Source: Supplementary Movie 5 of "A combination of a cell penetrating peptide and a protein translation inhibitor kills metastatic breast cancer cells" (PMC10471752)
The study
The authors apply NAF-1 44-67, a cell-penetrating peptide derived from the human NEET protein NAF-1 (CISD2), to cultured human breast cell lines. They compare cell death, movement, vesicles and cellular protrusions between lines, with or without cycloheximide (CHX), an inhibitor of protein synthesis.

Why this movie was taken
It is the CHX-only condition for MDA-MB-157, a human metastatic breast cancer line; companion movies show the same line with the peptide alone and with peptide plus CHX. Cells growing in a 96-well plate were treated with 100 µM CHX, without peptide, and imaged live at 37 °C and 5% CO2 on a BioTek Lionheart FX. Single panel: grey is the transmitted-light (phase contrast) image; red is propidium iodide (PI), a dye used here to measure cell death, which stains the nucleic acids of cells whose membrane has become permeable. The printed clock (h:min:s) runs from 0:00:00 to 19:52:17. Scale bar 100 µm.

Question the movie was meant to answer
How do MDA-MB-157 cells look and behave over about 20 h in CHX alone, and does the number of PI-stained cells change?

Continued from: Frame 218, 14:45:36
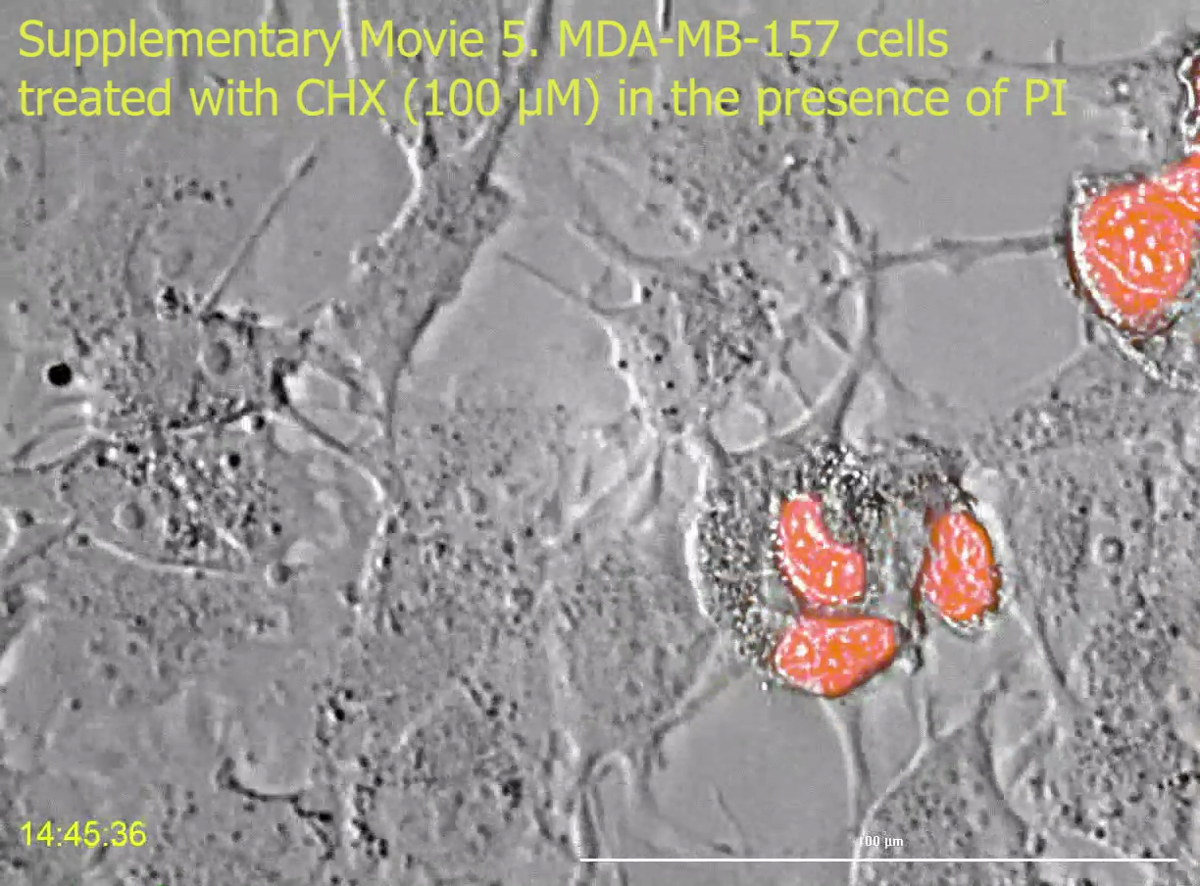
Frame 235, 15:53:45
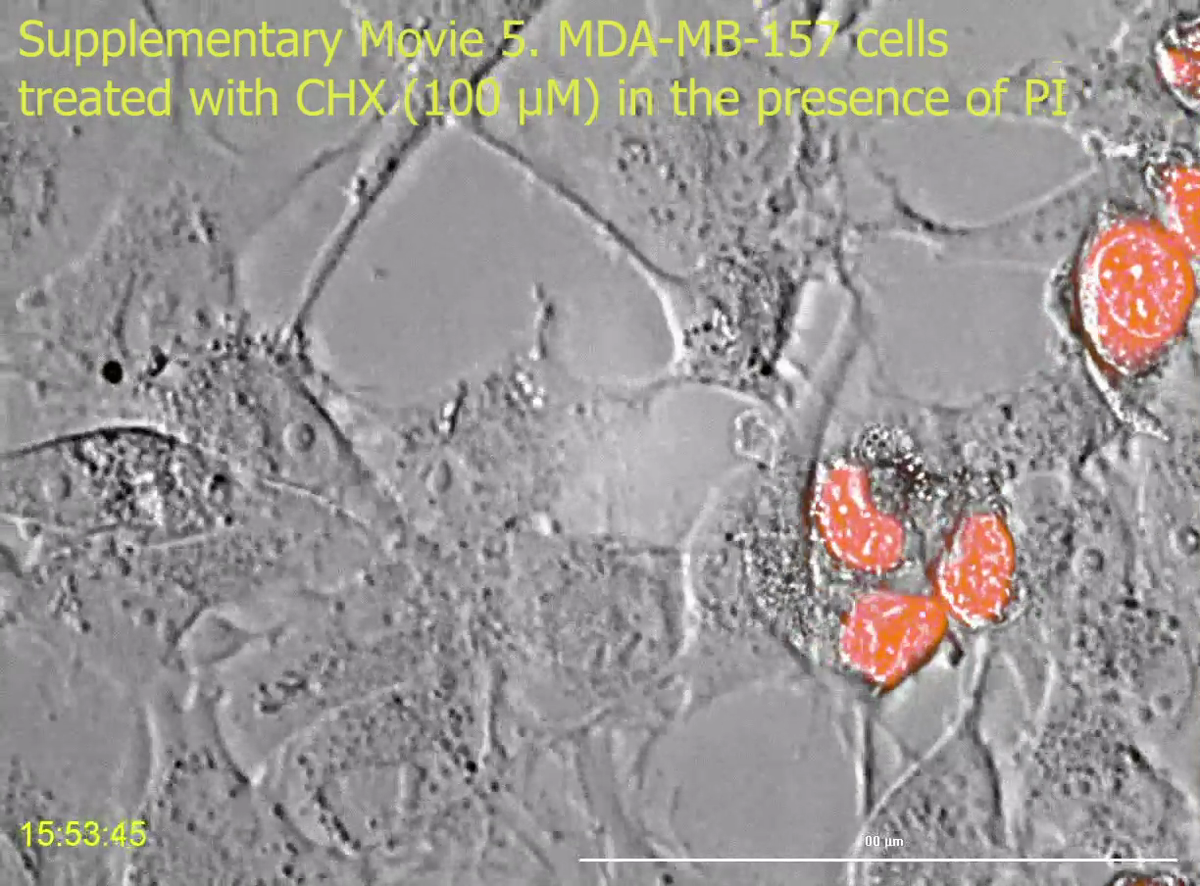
MDA-MB-157 cells continue to withdraw cytoplasm into thin tension-bearing processes at almost sixteen hours, while the living cells in view exclude PI. The broad cell above the centre narrows from about 15:10, and by 15:53 its edges are straight, arched cords around a clear area roughly 60 µm wide. Granular cytoplasm and thin fibres disappear from this space step by step, leaving a short remnant, so contraction around a few persistent adhesions probably opened it. The granular cell at the left gains a thick arched margin. Retraction now looks sustained rather than cycling here, though nearby cells remain broadly spread and CHX cannot be assigned as the cause.

The three clustered PI-positive bodies keep nearly the same arrangement: the lower one turns to meet its right neighbour by about 15:10, and the granular crescent beside them narrows by 15:53. Moving together favours a shared dead cytoplasm or firm tethers, without excluding a live cell holding them.

Stained bodies appear only at the field's edges, so their deaths cannot be timed.

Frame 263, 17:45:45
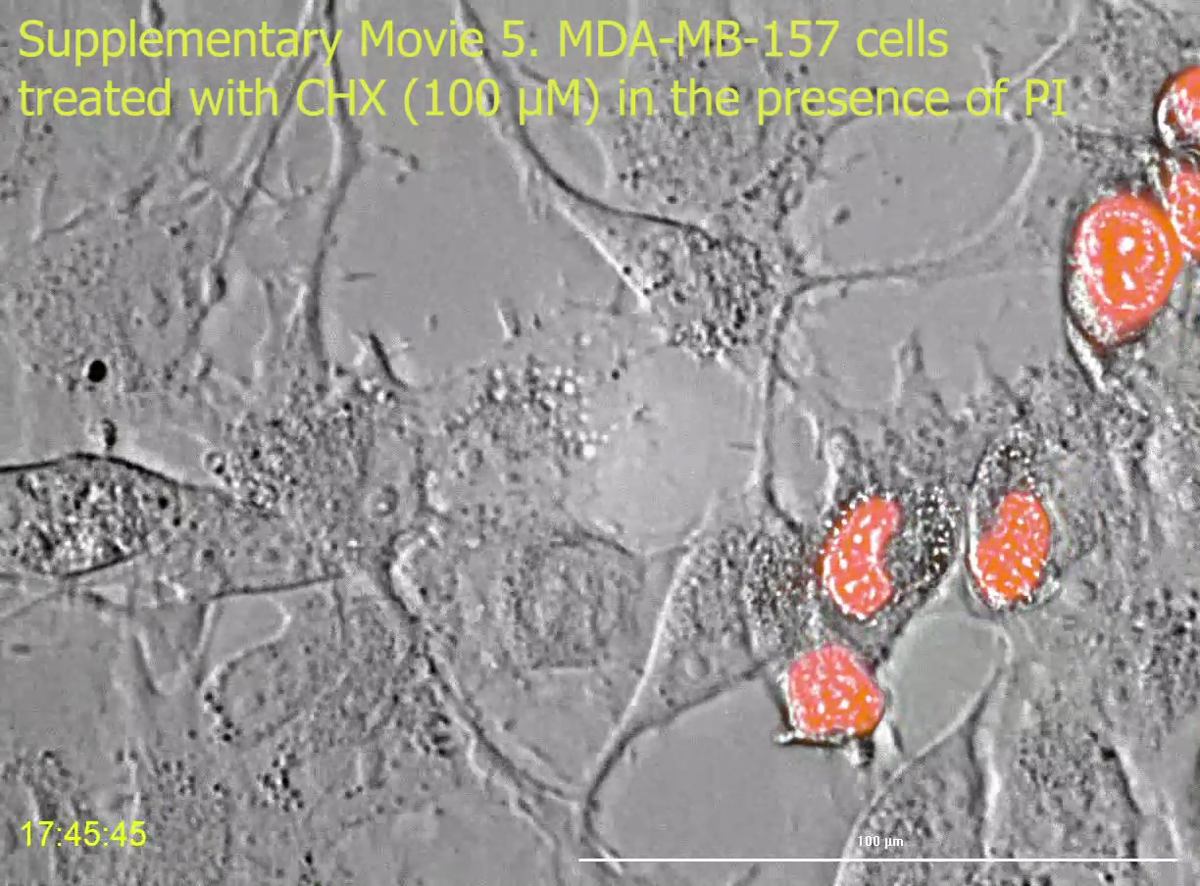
Tension in the MDA-MB-157 layer now pulls the three clustered corpses apart, while the live cells in view still exclude PI. The kidney-shaped and lower bodies touch around 16:13–16:27, then part after 16:47; the lower and right bodies go from contact to about 38 µm between centres by 17:45. As they separate, the kidney-shaped one keeps granular material in its concavity and the right one a granular cap with its own sharp margin. My suggestion of three nuclei in one dead cytoplasm is therefore less likely; tethered corpses fit better, although tearing of a shared remnant remains possible.

Live neighbours probably supply the pull. The left granular cell narrows into a spindle with sharp edges by 17:26, and long cords now arch around the clear area below the corpses. Existing contractile machinery evidently still works, though the spread cells' retreat cannot be assigned to CHX.

One stained body leaves at the bottom edge and another comes further into view at the upper right; neither marks recovery or new death.

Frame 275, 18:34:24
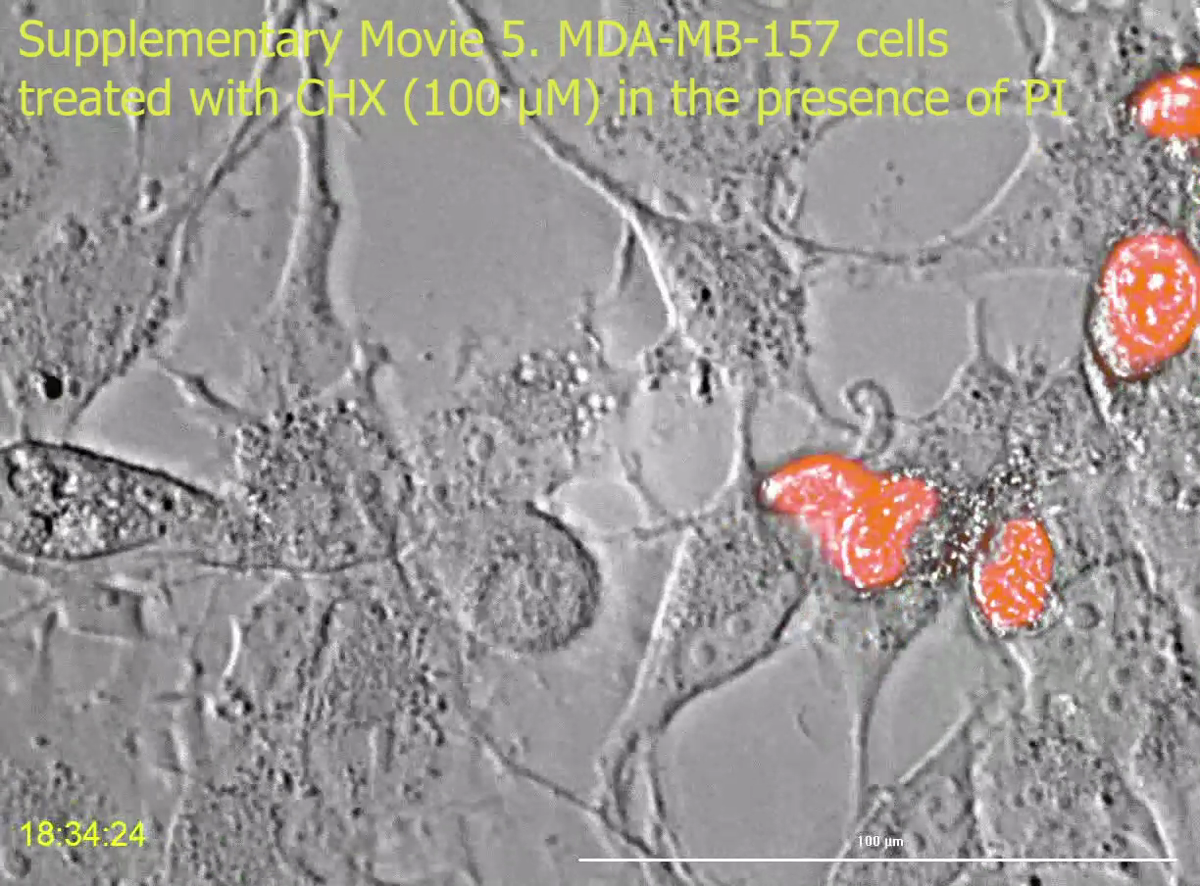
The lower corpse in the cluster loses its anchorage and is pulled past its kidney-shaped neighbour, while the live MDA-MB-157 cells keep contracting and excluding PI. It meets that neighbour by about 18:00, and the dark-edged foot holding its lower side is gone by 18:10. It then blurs and stretches along the neighbour's flank, and lies on the opposite side by 18:34, roughly 30 µm from where it began. Release followed by elastic recoil or a live cell's pull fits. The blur suggests it rose out of focus as it rolled past, so its changed shape need not be dead-cell activity.

The granular cap of the right corpse loses its sharp margin and joins the material beside the kidney-shaped body, so my case for wholly separate corpses is weaker.

Left of centre, a broad cell draws its margin into a sharp rounded lobe, mostly after 18:10, as clear space opens beside it. One stained body leaves at the right edge; no new PI uptake appears.

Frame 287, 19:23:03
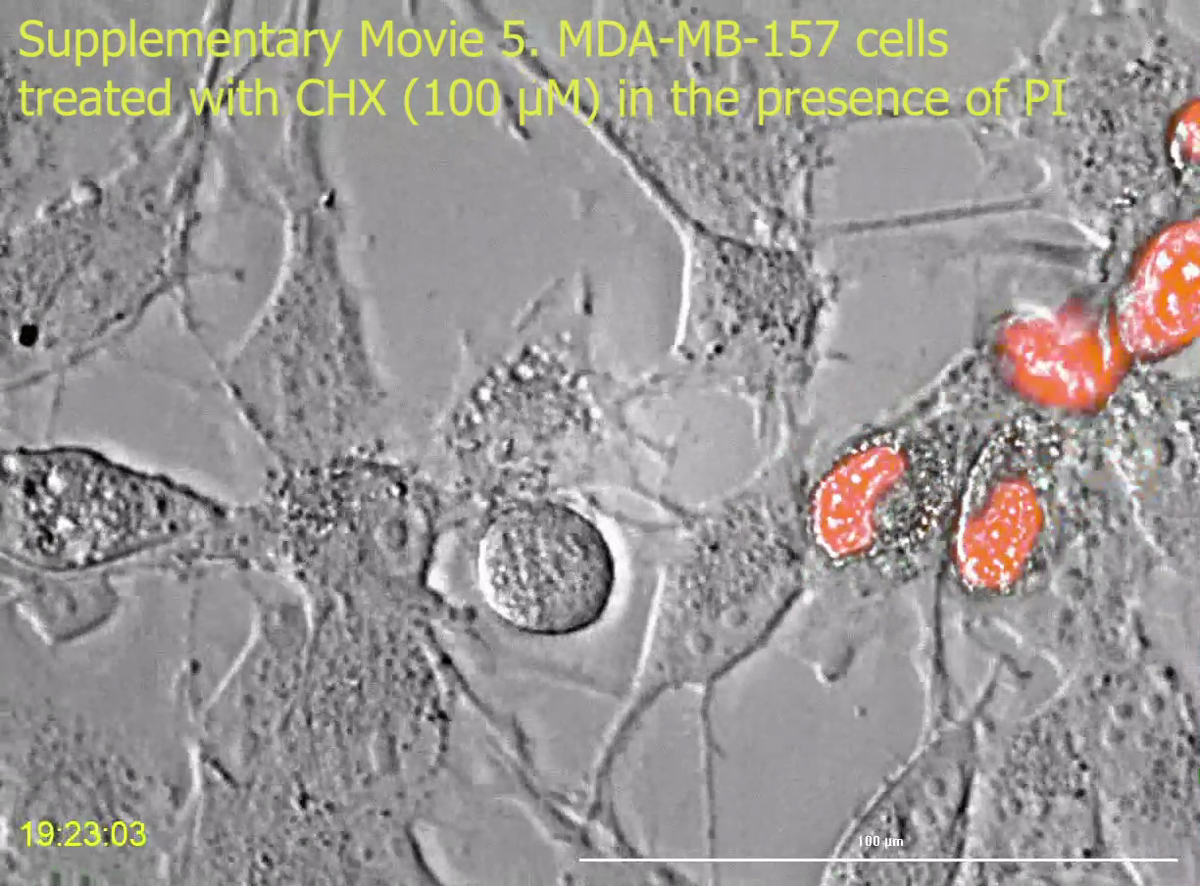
A living MDA-MB-157 cell gives up its spread form and rounds into a sphere about 22 µm across, still excluding PI. The lobed cell left of centre leaves short fibres at its margin around 18:49, becomes a smooth dome by 18:58, and a bright phase halo surrounds it by 19:23, showing that it now stands tall on little adhesion. Two causes fit. Partly detached HeLa cells round up by actomyosin contraction in a way that resembles mitosis (PMC10165398). Mitosis is also possible: no nuclear outline can be made out in the sphere, and in a companion movie an untreated cell of this line looks the same for about two hours before dividing. Entry into mitosis normally needs protein synthesis (PMC2946930), which argues against it if CHX is fully effective. The rounding may also precede death, but there is no blebbing or PI entry.

The released corpse tumbles away from its kidney-shaped neighbour, apparently reappearing about 40 µm away between 18:58 and 19:08 with a granular remnant beside it. It then overlaps the right corpse and rests against the edge corpse by 19:23. Such blurred, rapid movement suits loose attachment. The two corpses left behind each keep granular cytoplasm with a sharp boundary between them, which restores the case for separate dead cells. No new PI-positive cell is visible.

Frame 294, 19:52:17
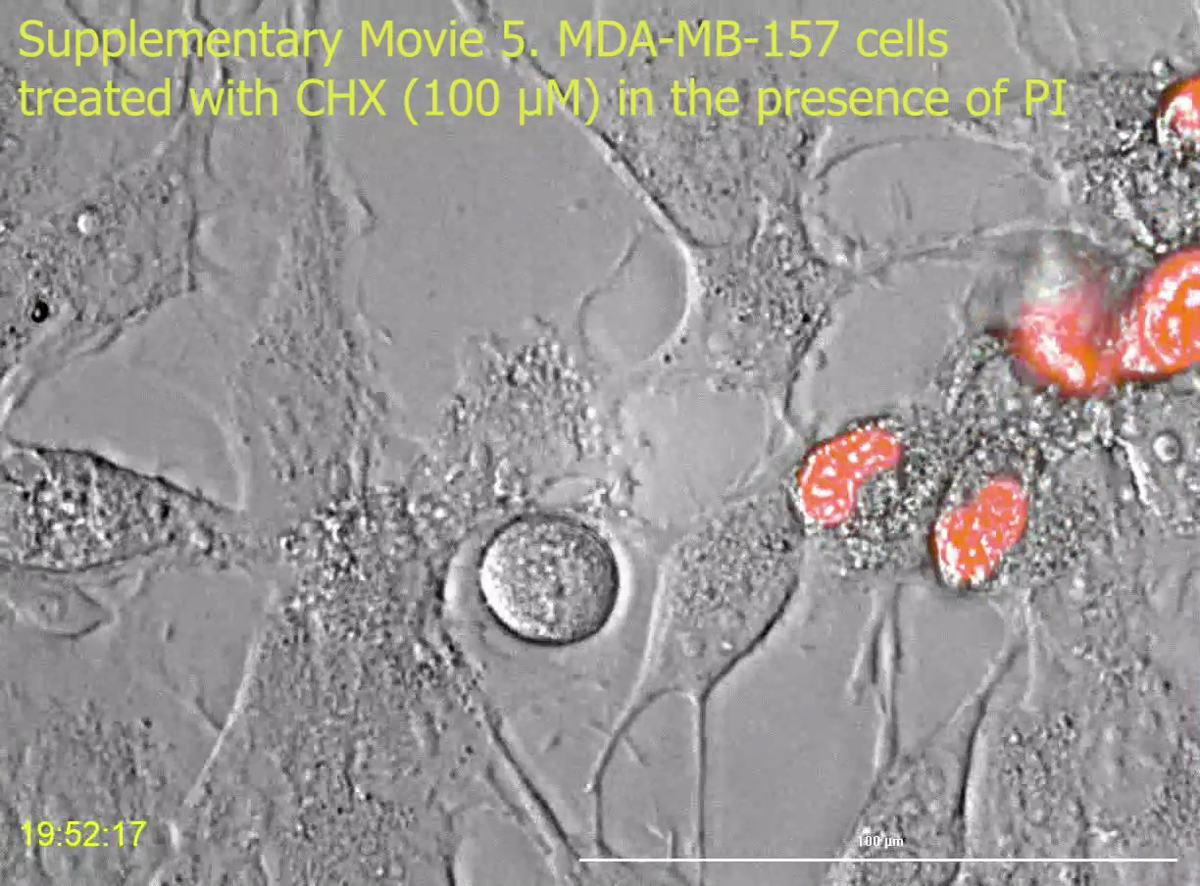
The rounded MDA-MB-157 cell stays spherical, about 23 µm across, and excludes PI to the end of the movie. Half an hour without blebbing, re-spreading or dye entry fits a viable cell that is either weakly attached or in mitosis; an untreated cell of this line stays round for about two hours before dividing, so the movie ends too soon to tell. Later death cannot be excluded.

Spread neighbours still remodel: the straight cord near the edge corpses gives way to curved, branching margins, and by 19:52 a thin curved outline, probably a lamella, borders the clear area above the centre. A late focus shift may sharpen it, and could also explain why the boundary between the paired corpses fades.

The released corpse rises and elongates until about 19:47, then partly returns, its lower end beside the edge corpse throughout. Pivoting on an attachment fits better than the free tumbling I suggested.

Five PI-positive bodies remain, all stained earlier. Over about 20 h in CHX, cells retract and thin into cords yet keep moving, and none in view visibly becomes PI-positive; deaths outside the field are unknown.

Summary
MDA-MB-157 cells spread and move by balancing actin-driven protrusion, adhesion and actomyosin contraction. CHX should stop them replacing the proteins involved, although this movie does not measure synthesis. At 0:00 broad, overlapping cells exclude PI beside about eight bodies already stained strongly. Through about 7:47 the living cells keep redistributing granules, probably vesicles or lipid droplets, and folding, withdrawing and re-spreading their margins. By 10:17 some cells are compact with tapering processes. At 11:16 retraction and re-spreading coexist; from 12:34 to 15:53 concave edges and taut cords frame widening clear areas, with smooth clear space rising from about 4% to 9% of the field, yet many cells remain spread.

Dead bodies are dragged, stretched and regrouped, best explained by tethers to moving live neighbours, though whether the clustered ones share cytoplasm stays unsettled. Around 18:00–18:34 one loses its anchorage. By 19:23 a living cell rounds up, and at 19:52 it still excludes PI. Motility therefore continues, with a less spread layer, on what are presumably pre-existing proteins.

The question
The movie answers partly. In CHX alone, the cells in view remain motile for about 20 h while many thin, retract and open gaps (compare 0:00, 10:17, 14:45 and 19:52). Untreated cells of this line also compact, draw out processes and leave clear space from about 10 h in a companion movie, so the retraction is not specific to CHX; whether CHX speeds it cannot be judged from one field of each.

No cell visibly changes from PI-negative to PI-positive after the start; one faint edge body stains strongly within ten minutes, either because it was already leaking or because its nucleus came into view. The count in view goes from about eight strongly stained at 0:00 to four at 10:17 and five at 19:52, because corpses cross the field's edge, not because cells recover. By contrast, with peptide plus CHX almost every cell in the companion field is stained by about two hours, and with peptide alone only a few are by the end. The untreated, peptide-alone and combined fields all begin without stained bodies, so the eight here could reflect the chosen field or CHX exposure before imaging. One small field cannot give a death rate.

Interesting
1. Retraction develops over hours without PI entry. It also occurs untreated, so ordinary contraction and migration may suffice; loss of short-lived adhesion proteins in CHX could add to it. Replicate untreated, CHX and CHX-washout fields, with labelled paxillin and actin and a measure of protein synthesis, would test this.

2. One cell rounds to about 23 µm by 19:23 and stays PI-negative without blebbing through 19:52. An untreated cell in a companion movie looks the same for about two hours and then divides, so mitosis competes with detachment or early death. Division would mean that the CHX block was incomplete or that the cell had enough mitotic protein already. With one cell, confidence is low. Longer imaging with a live chromatin dye and caspase and annexin V reporters would separate these.

3. PI-stained corpses persist for hours, tethered and carried by the layer, and are not visibly cleared. Live cells may thus exert force on dead neighbours, and corpse movement could be mistaken for motility. I am fairly sure of passive pulling in several episodes, but residual contraction remains possible. Cutting a tether with a laser, or inhibiting myosin II, while tracking corpses and substrate traction, would test it.

